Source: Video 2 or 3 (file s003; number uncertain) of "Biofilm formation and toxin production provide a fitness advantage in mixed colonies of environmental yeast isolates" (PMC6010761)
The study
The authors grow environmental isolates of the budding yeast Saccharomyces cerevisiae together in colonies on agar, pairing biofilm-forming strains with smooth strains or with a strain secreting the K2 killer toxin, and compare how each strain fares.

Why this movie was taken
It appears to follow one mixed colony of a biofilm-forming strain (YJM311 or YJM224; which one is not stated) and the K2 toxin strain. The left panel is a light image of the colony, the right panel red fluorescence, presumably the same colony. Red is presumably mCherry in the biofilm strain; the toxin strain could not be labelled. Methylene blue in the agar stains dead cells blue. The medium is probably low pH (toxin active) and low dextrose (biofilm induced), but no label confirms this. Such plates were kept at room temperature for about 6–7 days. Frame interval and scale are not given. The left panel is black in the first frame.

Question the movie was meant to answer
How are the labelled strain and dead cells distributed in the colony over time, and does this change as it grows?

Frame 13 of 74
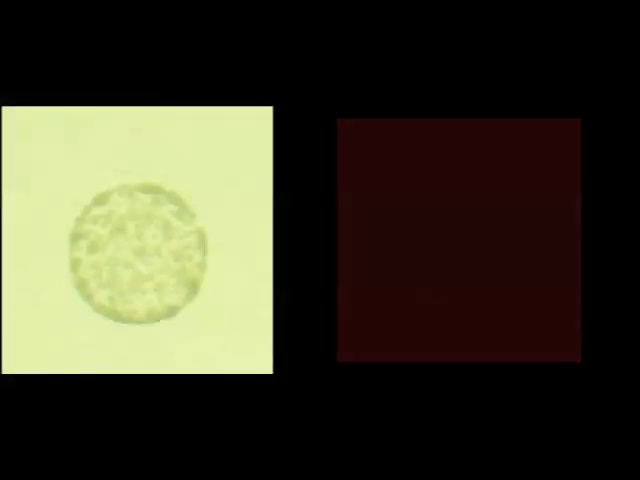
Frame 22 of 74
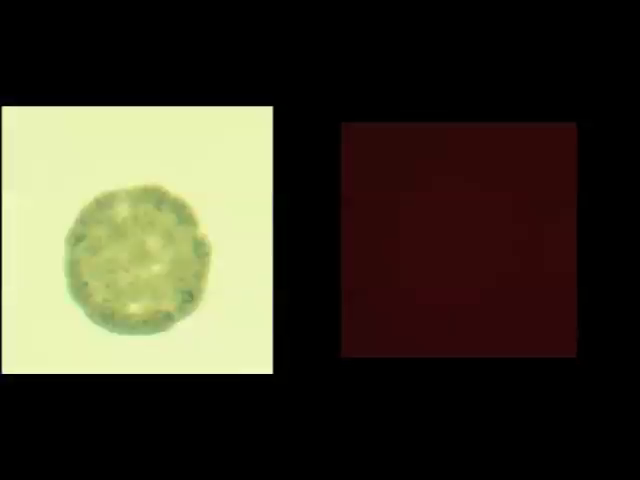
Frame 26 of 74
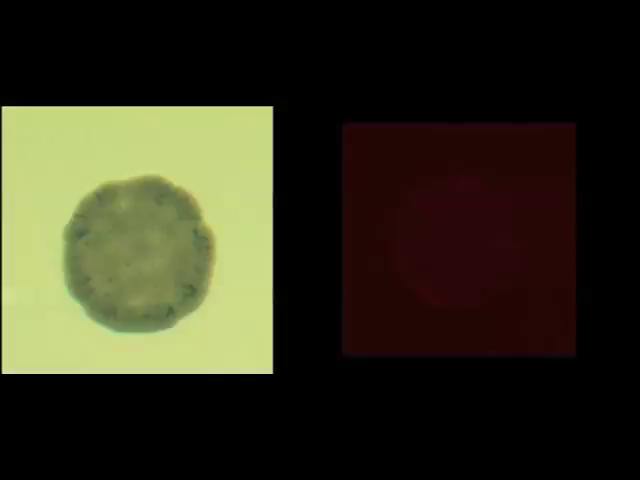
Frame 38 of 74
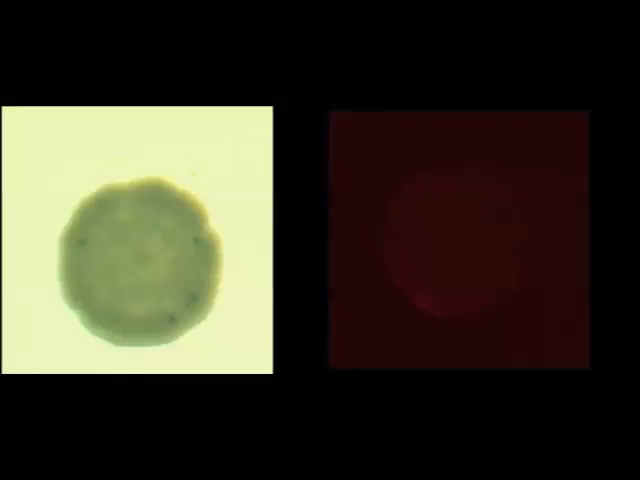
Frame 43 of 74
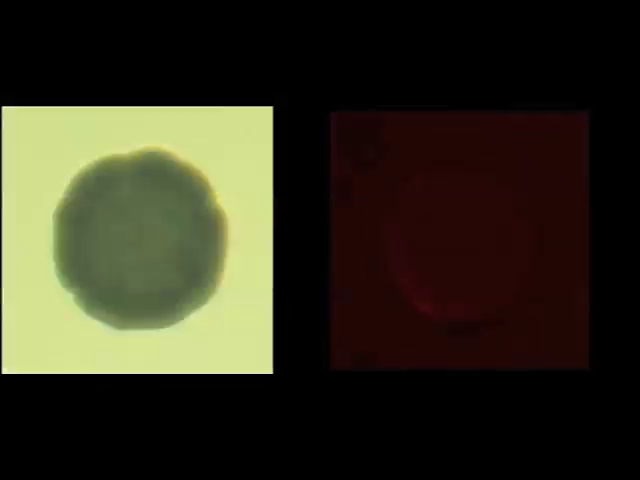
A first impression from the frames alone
Dye-stained foci arise at sites that were already dense patches in the founding rim. At least two dense patches in the rim at frames 13-17 sit at about the same place, relative to the colony outline, as stained foci at frames 22-29, and one remains visible to frame 38. The foci later lie close to the radius of the original footprint. The earliest, densest clusters may therefore be where cells later die or stop reducing methylene blue. Drying drops often concentrate cells at the edge, so high founder density, with early strain contact or local sugar depletion, could set the site of death before the colony expands. The notes treated the foci as appearing later, probably at strain contacts, and did not trace them back to founder patches.

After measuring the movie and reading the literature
Dark rim spots mostly trace to early clumps
In one colony of a single toxin-making yeast, three of the four longest-lasting dark spots at the old rim sit on clumps already dense at about 18 hours, but most early clumps never become such spots, extra dye in the spots could not be shown, and the colony holds no second strain to be killed.

The tests that would settle cause are missing: there is no thickness measurement, no replicate, no K2-cured colony and no density manipulation. The one test of extra dye that could be run did not support it. What follows concerns one colony.

That colony is not a mixture. The supplement lists YJM224 alone, K2 alone, then the mixture, and s003 fits the second: smooth, with almost no red, while s002 is wrinkled and bright and s004 mixed and red. Toxin killing between strains therefore cannot explain its spots.

The movie consists of 17 stills at 6-hour steps. The 'founding' disc of frames 13-17 is about 12-18 hours old and shows grown microcolonies, not founders; at about 6 hours there is only an outline.

I aligned the stills on the interior and asked whether the rim agreed. Its texture at 12 hours correlates 0.75 with that at 24 hours and 0.59 with that at 42 hours; wrong rotations never exceed 0.29. The interior persists nearly as well, and texture persists in both other movies. Cells deposited on agar largely stay put.

Darkness at the positions of later foci was already above rotated positions in the early stills (p=0.003). Of the four strongest foci at frame 38, three lie on dense patches of the 18-hour image (p=0.035), but only two on those of the 12-hour image (p=0.23). With eight foci the counts are seven (p=0.006) and six (p=0.017). One of the four lasting foci had no clump beneath it. In reverse, at most 7 of 25 patches hold a focus, and patch density did not predict later darkness. Early clumps bias the position of foci but do not suffice to make one.

Are foci places of extra death? They absorb more red light than their ring, but once green absorbance is taken into account the excess is not significant in any of five stills (p=0.053-0.58). Compression makes this a weak test. Thick, old clumps explain the darkness without more death per cell; that explanation is inferred, not measured.

The paper does not report the foci. Its end-point images show all K2-alone colonies blue-centred on this medium, so dye uptake without a rival is usual. The nearest work opened is a review describing density-linked, inducible local death in B. subtilis. What is left as new is only the tracing of dark rim spots to early clumps in one smooth yeast colony. I rate it a modest new case of a known kind.

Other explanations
1. Local extra death set by density (the reader's idea), about 12%. For: position bias. Against: density did not predict darkness, 1 of 4 foci off-patch, no significant extra blue (5 of 5 frames p>0.05). Untested: death per cell.
2. Self-killing of cells that lost the K2 virus, about 5%. For: the paper says the virus can be lost at high temperature. Against: nothing measured; these plates were at room temperature. Untested.
3. Toxin killing at contacts between strains, under 3%. Against: one strain only by the VS2 legend; red 99th percentile 23-40 in sampled main frames against 88-100 in the labelled movies.
4. Folds, air or optical effects not linked to early clumps, about 5%. For: the 340 deg focus has no early patch. Against: early darkness at foci beats rotation, p=0.003.
5. Repeated frames, drift or compression making the match, under 5%. Repeats are real within each still, but separate stills agree after interior-only alignment. Compression does limit the colour test.

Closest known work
Nearest: PMC12432192 (opened by passages), a review reporting that in B. subtilis biofilms local death occurs in areas of high cell density and that altering density locally induced death; it also says no dead cells were seen at wrinkle bases in S. cerevisiae biofilms. Same: density and place of death. Differs: bacterium, matrix wrinkling, experimental proof; here correlation in one smooth yeast colony, with death unproven. Left as new: only the tracing of dark rim foci to 12-18 h clumps.
PMC5863959 (opened by passages): models death-driven wrinkling; death attributed to nutrient depletion, density and waste.
PMC9122948 (opened by passages): founder positions map to mature strain layout; not death.
PMC12271256 (opened by passages): yeast colonies with dye-marked death at the centre and in a ring behind the edge; no founder clumps.
PMC3736409 (opened by passages): yeast microcolony differentiation timed by plating density; not rim foci.
PMC11835635 (opened by passages): K2 immunity and suicide assays; no spatial foci.
PMC10444754 (abstract only): drop drying sets early cell positions; plasmid transfer.
PMC3503208 (Asally 2012) was not available.

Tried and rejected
The first footprint sizes were wrong (32 px in a check, 48 px), so a check's 'rim' results and focus lists came from the interior and are discarded; a check uses 71 px. A red-minus-green pixel map was too blocky to locate stain. In a check segmentation failed for other3 frame 13 and undersized main frame 16; those rows are ignored. The percentile mean for 8 foci used a maximum filter and assumed independent foci; a check repeats it by rotation without the filter. Focus detection was not run on the other movies. Strain contact as cause was rejected from the supplement legend.

